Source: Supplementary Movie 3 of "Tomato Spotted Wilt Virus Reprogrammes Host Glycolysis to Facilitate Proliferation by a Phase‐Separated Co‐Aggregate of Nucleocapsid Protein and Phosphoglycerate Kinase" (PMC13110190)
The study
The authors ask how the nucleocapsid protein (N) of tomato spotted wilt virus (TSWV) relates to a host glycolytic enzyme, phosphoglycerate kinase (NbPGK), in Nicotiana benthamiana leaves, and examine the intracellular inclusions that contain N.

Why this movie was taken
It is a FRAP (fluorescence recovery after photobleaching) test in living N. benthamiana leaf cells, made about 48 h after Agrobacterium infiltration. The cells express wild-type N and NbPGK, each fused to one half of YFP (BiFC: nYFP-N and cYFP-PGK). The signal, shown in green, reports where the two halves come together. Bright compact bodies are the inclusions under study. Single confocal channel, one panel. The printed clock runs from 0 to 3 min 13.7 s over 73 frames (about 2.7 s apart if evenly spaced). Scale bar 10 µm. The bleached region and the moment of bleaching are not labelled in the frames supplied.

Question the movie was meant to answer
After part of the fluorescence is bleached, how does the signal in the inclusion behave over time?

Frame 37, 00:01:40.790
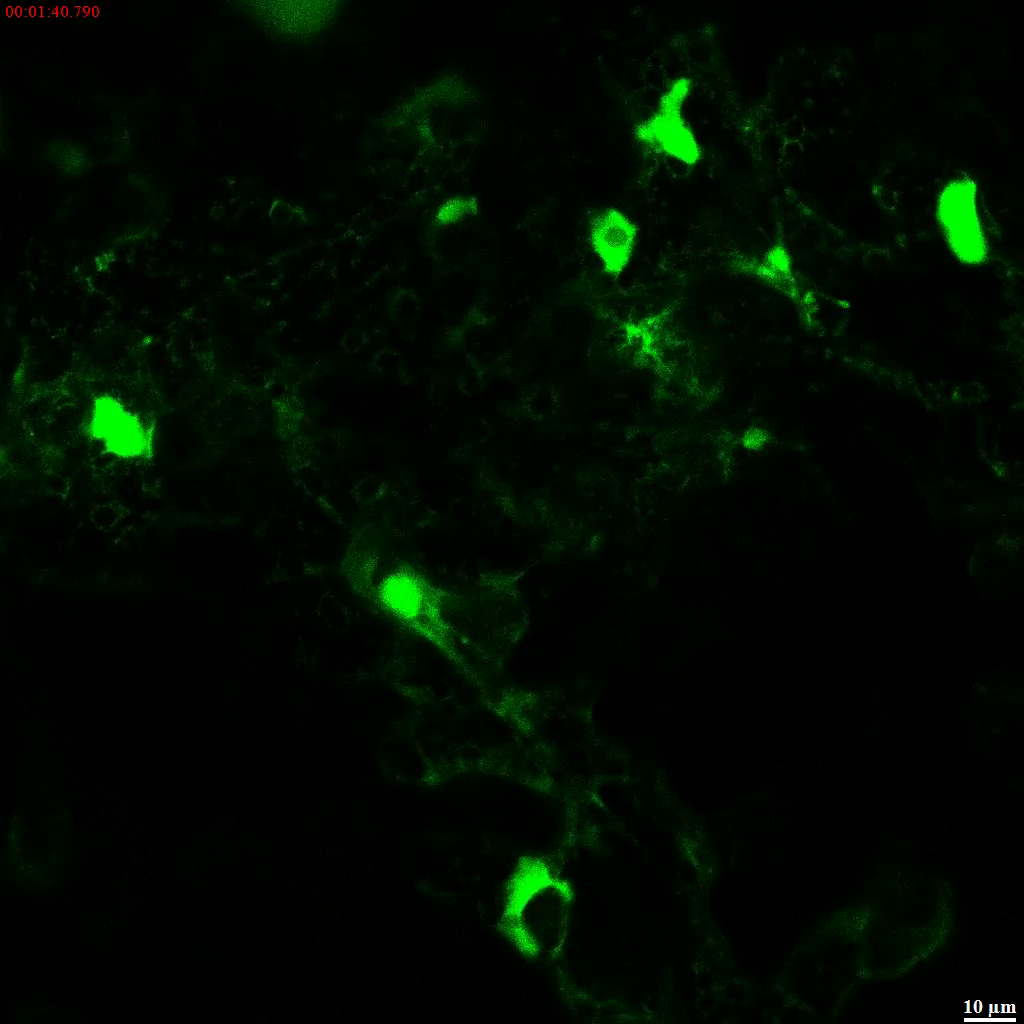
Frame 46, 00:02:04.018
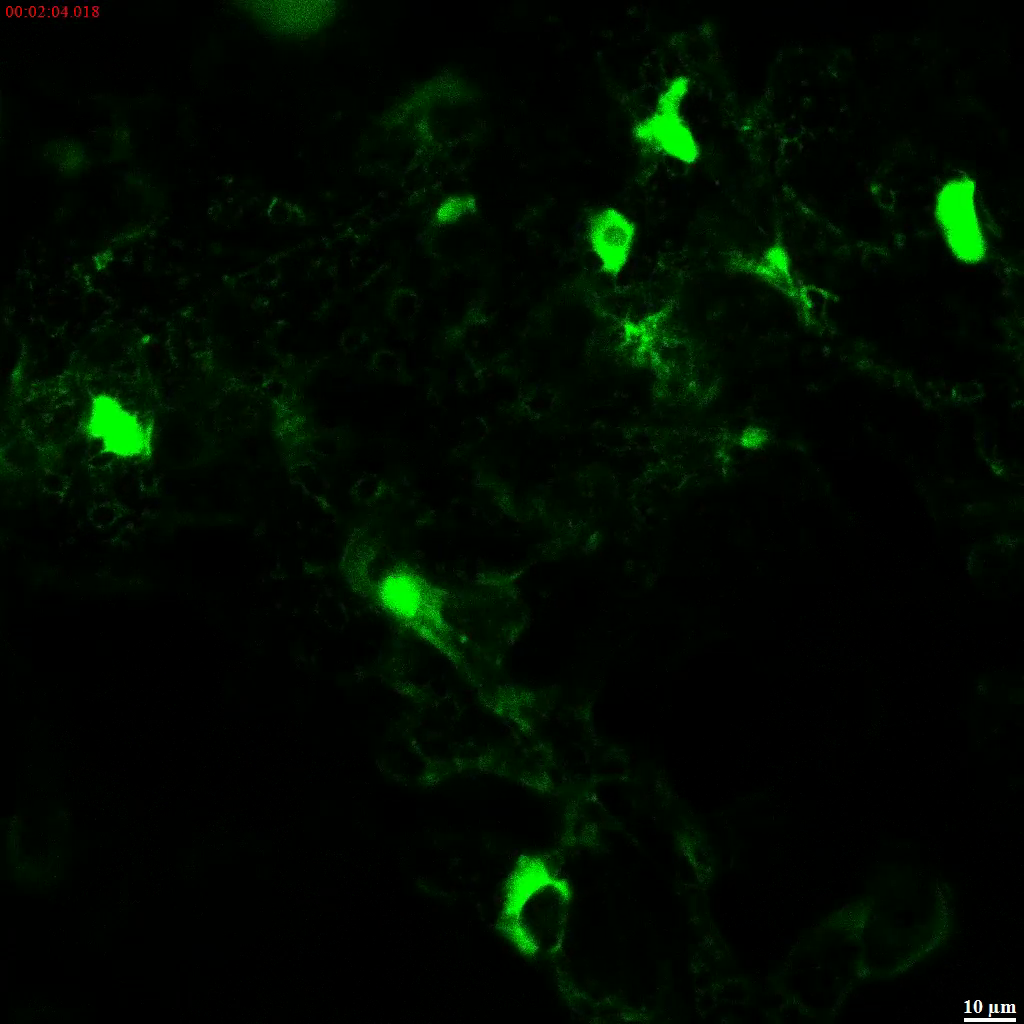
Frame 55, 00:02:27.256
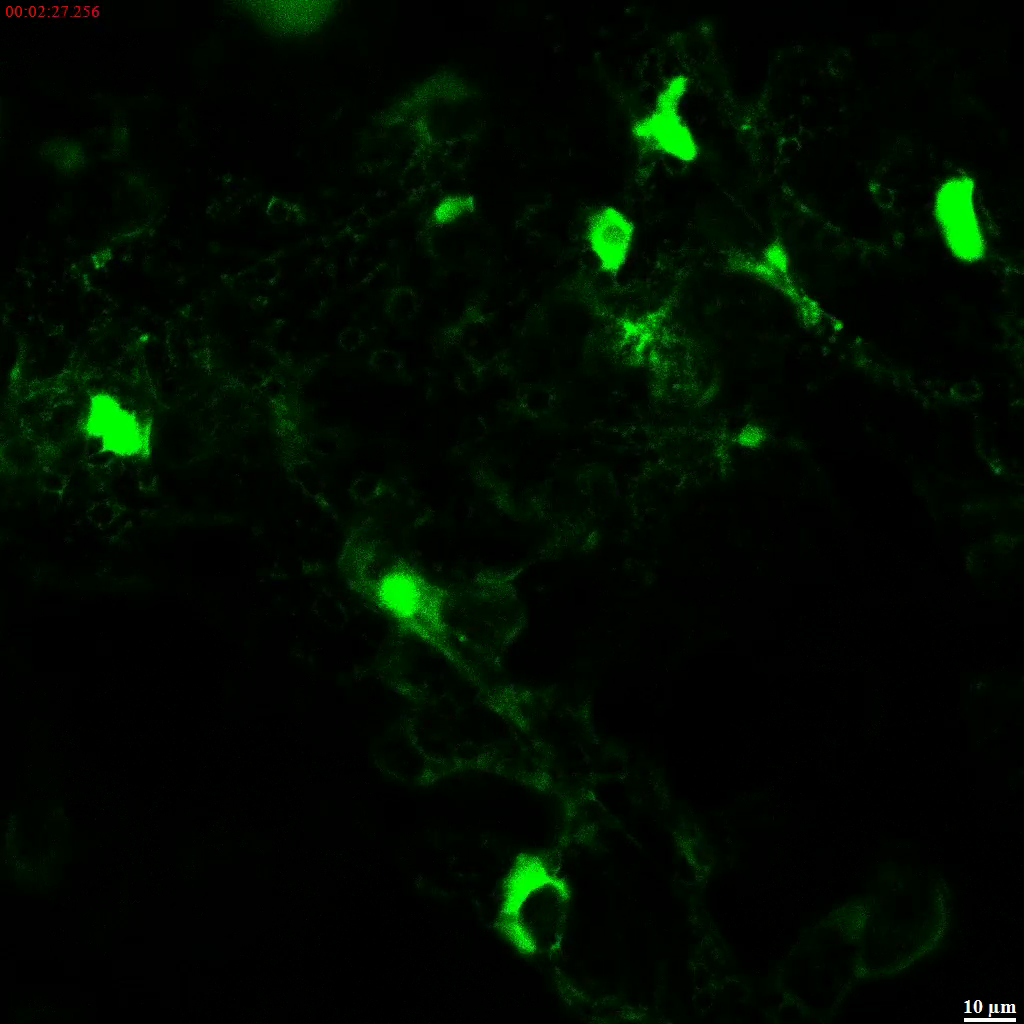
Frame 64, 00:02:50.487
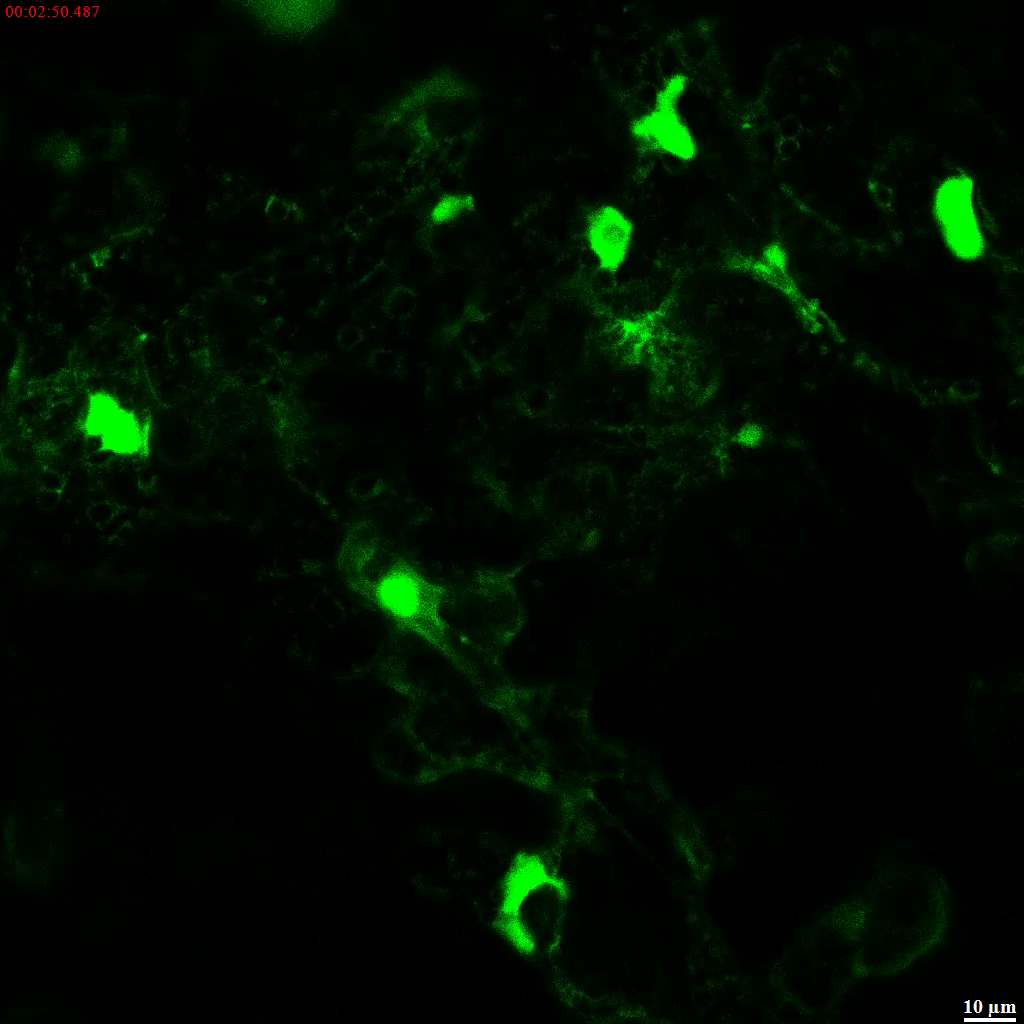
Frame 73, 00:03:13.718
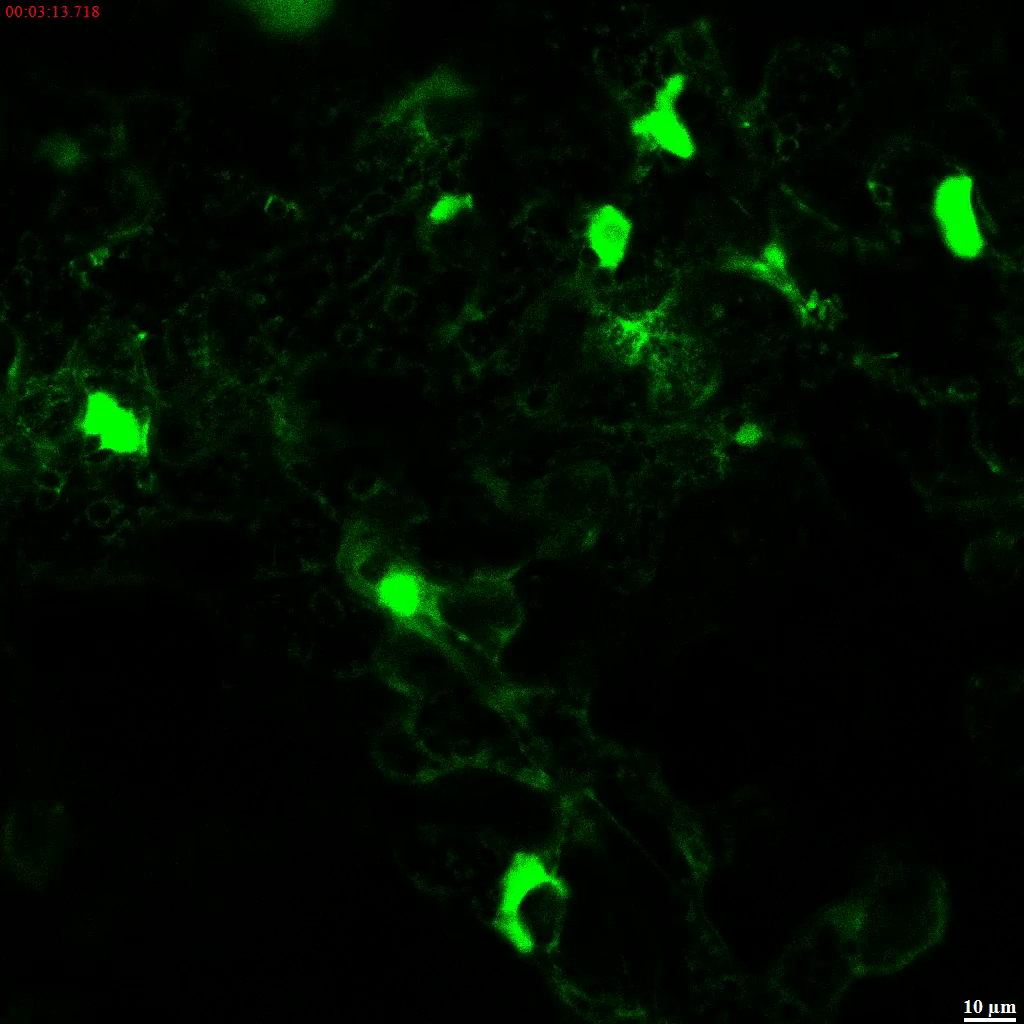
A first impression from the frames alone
Recovery does not slow down: after a lag it speeds up late in the movie. By the notes' estimates, the bleached zone gains only a few percent of the visible loss between about 1:41 and 2:04, then about 10-15% in each later interval of about 23 s, with no plateau. Simple diffusion or first-order unbinding should give a curve that keeps slowing. The edge also stays traceable until about 2 min and blurs only afterwards. A late rise could mean that the inclusion's material loosens after bleaching, that supply arrives from unbleached depths after a delay, or that the focal plane moves out of the bleached volume. Other bodies and the cytoplasm brighten after about 2 min and the whole field drifts sideways by roughly 2 µm, so focal drift is the leading mundane explanation. The zone nevertheless gains more than its rim, although the near-saturated rim has little room to rise.

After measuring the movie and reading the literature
Late FRAP speed-up probably reflects a focus shift
In one bleached inclusion the spot refills about 2.5 times faster after two minutes, but 46 of 74 unbleached patches of cytoplasm in the same view also turn upward then, so a small change of focus is the likelier, though untested, cause.

No z-stack exists, so the cause cannot be tested directly, and one available test went against the explanation preferred here.

The movie asks whether a bleached disc inside an inclusion holding TSWV N and the host enzyme PGK refills. The first reader saw refilling speed up after two minutes. In this one inclusion the pixels confirm it: about 0.33 grey levels per second before 125 s, then 0.94, 0.84 and 0.75. It is a single step, not a lag, and the slopes ease afterwards. The zone is unsaturated after bleaching, and the step survives when the measuring circle follows the hole.

If only the inclusion had loosened, the rest of the field should not change. Yet 46 of 74 unbleached cytoplasm tiles turn upward at the same time, against 8 of 52 in the N-YFP control (Movie S7); 32 of 74 match or exceed the zone's 19% excess over its earlier trend. Six of nine unbleached bodies turn from dimming to brightening while three do not, so this is no simple gain change. The hole slides about 0.6 µm within a body that stays put, and drift in y quickens. Dividing by the inclusion's unbleached rim removes the support for an upward break. A shift of focus or tilt explains these together; that is inference.

Several measurements disagree. The zone steps up in 7 of 8 sectors but the rim in only 4 of 8, and sectors do not match (rho 0.31, p=0.46). Brighter tiles have no median excess, and 12 of 21 lack a clear upturn. Two of the six turning bodies turn at 75-80 s. Division by distant structures leaves a break, and the rim may itself be recovering, so its correction may be too strong. I therefore put focus change at about 65%, with supply from depth or cytoplasm next, and loosening about 10%.

The step is absent in 2 of 2 other FRAP movies: N-YFP inclusions, where an added step of this size was clearly visible, and purified droplets. The disc keeps a flat floor and a nearly sharp edge, unlike the gradient expected when diffusion inside the dense phase limits recovery (theory); clipping and focus prevent a firm mechanism.

The paper calls the signal recoverable and gel-like. Its averaged curves slow smoothly, and no FRAP settings for this movie were found by keyword. Searches listed no late-accelerating condensate FRAP. Verdict: real in the pixels of one inclusion, most likely optical.

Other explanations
(a) Late rise in mobility, or loosening (about 10%). For: zone step in 7 of 8 sectors v 4 of 8 rim sectors; residual after correction. Against: 46 of 74 cytoplasm tiles turn up too; no inward gradient, little edge widening; 0 of 2 other FRAP movies; published n=3 mean slows.
(b) Delayed supply from unbleached depth, or from a cytoplasmic pool that itself rises (about 17%). For: the disc rises uniformly and the cytoplasm brightens at the same time. Against: does not explain why unbleached bodies turn; cannot be separated from defocus without z data.
(c) Video coding (about 5%). For: coding regime changes near frame 25 and relaxes after about frame 50. Against: S7 has the same coding history and no upward break.
(d) Display clipping (<3%). Post-bleach zone unclipped; clipping would flatten a late rise. It does spoil percent recovery and hides rim gain.
(e) Reversible photoswitching of the YFP tag: may feed the early phase; no reason to start at 2 min under constant imaging (inference).

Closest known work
Nearest, opened: PMC13110190 (source). Same movie; reports ordinary partial recovery. What is left as new is one late step in one inclusion, probably optical.
PMC13645380 (opened): condensate exchange theory; exchange limited outside the dense phase gives uniform recovery, dense-phase diffusion a gradient; simulated curves exponential or double exponential. Same: uniform recovery. Differs: whole-droplet model; no acceleration in the passages read.
PMC4169462 (opened): photoswitching artefacts in FRAP; bears on the early phase only.
PMC9767369 (opened): rabies N in condensates shows no recovery, unlike P.
PMC13399255 (opened): automated FRAP with autofocus in the loop; passages read do not describe this artefact.
PMC8580480, PMC11480758, PMC3415426: search listings only.
Searches listed no late-accelerating condensate FRAP curve. That focal drift distorts FRAP is established knowledge.

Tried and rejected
Codec as cause: same coding history in S7 without the step. Registration or fixed-ROI error: hole-centred core gives the same step. Laser or gain change: 3 of 9 bodies dim while 6 brighten. Sector match between rim and zone: run, came out against focus (rho 0.31, p=0.46). S7 far-reference correction showed an upturn, but its reference fell to 0.88 because puncta move; discarded. Some early windows missed their bodies; redone by segmentation. Fitted hole depth not used because its rim level is near saturation.

